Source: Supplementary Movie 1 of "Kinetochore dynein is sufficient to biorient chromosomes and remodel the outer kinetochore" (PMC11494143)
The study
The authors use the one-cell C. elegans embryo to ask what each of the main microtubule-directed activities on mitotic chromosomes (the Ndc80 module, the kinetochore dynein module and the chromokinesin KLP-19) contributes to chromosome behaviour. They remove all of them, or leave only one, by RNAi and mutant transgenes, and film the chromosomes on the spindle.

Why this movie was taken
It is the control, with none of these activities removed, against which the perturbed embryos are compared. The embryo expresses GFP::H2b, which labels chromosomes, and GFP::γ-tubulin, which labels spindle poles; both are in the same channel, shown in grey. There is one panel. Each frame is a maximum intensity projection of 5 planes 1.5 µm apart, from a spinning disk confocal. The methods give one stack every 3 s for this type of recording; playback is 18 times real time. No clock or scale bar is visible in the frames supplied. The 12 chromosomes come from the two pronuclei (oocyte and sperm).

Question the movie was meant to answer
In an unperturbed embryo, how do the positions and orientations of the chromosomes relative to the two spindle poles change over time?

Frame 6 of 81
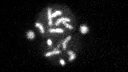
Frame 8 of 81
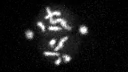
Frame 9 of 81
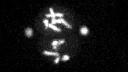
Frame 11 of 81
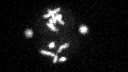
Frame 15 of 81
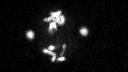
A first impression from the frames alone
Chromosomes of both parental sets first move away from the pole-to-pole line, opening a chromatin-poor corridor, before they gather on it. The notes follow movement along the spindle; across it there is an early outward phase. The compact lower chromosome goes from roughly 18% to roughly 26-27% of the pole-to-pole distance from the axis between frames 8 and 14, then holds. The innermost upper rod also retreats from the axis over the same frames and returns around frame 17. The outermost edges stay still or move inward, so each set compacts within its own territory while the gap roughly doubles. This could be a microtubule bundle growing down the middle, outward chromokinesin pushing, or each envelope remnant collapsing around its own chromosomes. It means congression toward the equator and gathering onto the axis are separate processes with opposite early directions.

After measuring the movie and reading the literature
Gap between parental chromosome sets widens, then closes
In one filmed control worm egg, just after the envelopes of the egg and sperm nuclei become leaky, the innermost chromosomes of each set draw back from where the two nuclei touch, leaving a strip free of visible chromosomes for about half a minute before the sets line up together.

The first limit is depth. There is one control movie, each frame projects five planes, and nothing labels membranes or microtubules, so true radial movement and cause are untested. A dim rod, probably the missing lower chromosome, appears inside the strip at frames 17-20.

Within the projection the observation is real. A strip free of visible chromosomes widens from 3 px at frames 4-6 to 14 px at frames 13-14 and closes by frame 21, at three thresholds. The lower compact chromosome moves from about 9 to 15 px from the axis. From frame 2 to 13 the inner tenth of the signal moves away from the pronuclear junction in both sets, 4.4 to 11.7 and 3.2 to 8.4 px. The sets narrow (SD 6.9 to 4.5 and 7.5 to 5.1), but their means also shift outward (14.2 to 18.2 and 13.2 to 15.3). They do not merely compact about fixed centres.

The strip is not centred on the pole-to-pole line. In the three movies where junction and line can be separated, its centre lies 0.8-1.6 px from the junction and 4.8-5.1 px from the line. In the other two they cannot be told apart. Because chromosomes begin in two pronuclei, a gap at the junction is partly expected. The reader's envelope-remnant option therefore fits best (55%), while microtubules entering along the junction remain possible.

Repetition is limited. By frame 20 both inner edges retreat in the control and in Movie 5; Movies 4 and 3 do so later, and the blank slate in one set only. Two of two movies depleted of KLP-19 by RNAi open strips of 10 and 13 px, arguing against a chromokinesin requirement, although a klp-19+ndc-80 still shows no gap. Stills of five other controls show a clear gap in two, a diagonal one in one and none evident in two. I withdraw the idea that chromosome-bound activity is needed: a still lacking all main activities has a gap.

The source paper measures spread along the spindle and orientation, not this gap, in the passages read, and its 0 and 60 s control panels straddle the phase. The nearest paper I opened, PMC8956289, already reports that pronuclei shrink as microtubules invade and that membranes keep the parental sets apart until shortly before anaphase. PMC6634967 reports chromosome gathering after NEBD in human cells without microtubules. What is left is a brief, measured retreat of inner chromosomes in one control embryo. Full-depth stacks with a membrane marker in several controls would decide it.

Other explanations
1. Projection (rotation about the spindle axis, or chromosomes outside the z range) as main cause: 25%. For: dim rod at frames 17-20; no 3D data. Against: inner members of both sets retreat together, visible gaps in some other controls' stills.
2. Microtubules entering the centre and displacing chromosomes: 15%. On the exact pole line this is disfavoured in 3 of 3 separable movies; along the junction it is untested. It fits the outward shift of set means. Human rosette known (abstract only, PMC5832872).
3. KLP-19 pushing as a requirement: 3%. Two of two movies depleted of KLP-19 by RNAi (4, 5) with widened strips, 10 and 13 px. Against this exclusion: another dynein-only still (Supp. Fig. 2a, no NDC-80 transgene) shows no gap at 60 s.
4. Bleaching, threshold or pole-tracking artefact: 2%. Same course at three thresholds, stable pole distance.

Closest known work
PMC8956289 (passages read), nearest: C. elegans zygote; pronuclear surface decreases as microtubules invade, space is confined by envelope remnants, parental chromosomes stay separated by membranes until scission. Differs: inner chromosomes moving back from the junction not described in passages read.
PMC6634967 (passages read): human cells; chromosome-scattering volume falls after NEBD with similar kinetics without microtubules, attributed to actomyosin on envelope remnants. Differs: one nucleus, no central gap described in passages read.
PMC7544505 (passages read): lamina loss needed for the membrane gap; parental sets can align while separated.
PMC5832872 (abstract only): prometaphase rosette.
PMC8563290 (opening only): dual spindles in bovine zygotes.
Left as new: the brief, measured inner retreat in one control.

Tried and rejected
My earlier suggestion that chromosome-bound activity may be needed is dropped: the blank slate's lower set also retreats (6.1 to 8.9 px) and its sets tighten by frame 55, and a still lacking all main activities shows a gap. My earlier "all five movies follow the waist" is narrowed to 3 separable movies. "Compaction about its own centre" is narrowed because means shift outward. KLP-19 requirement and intensity artefacts disfavoured. Automated search for the dim rod was indecisive.

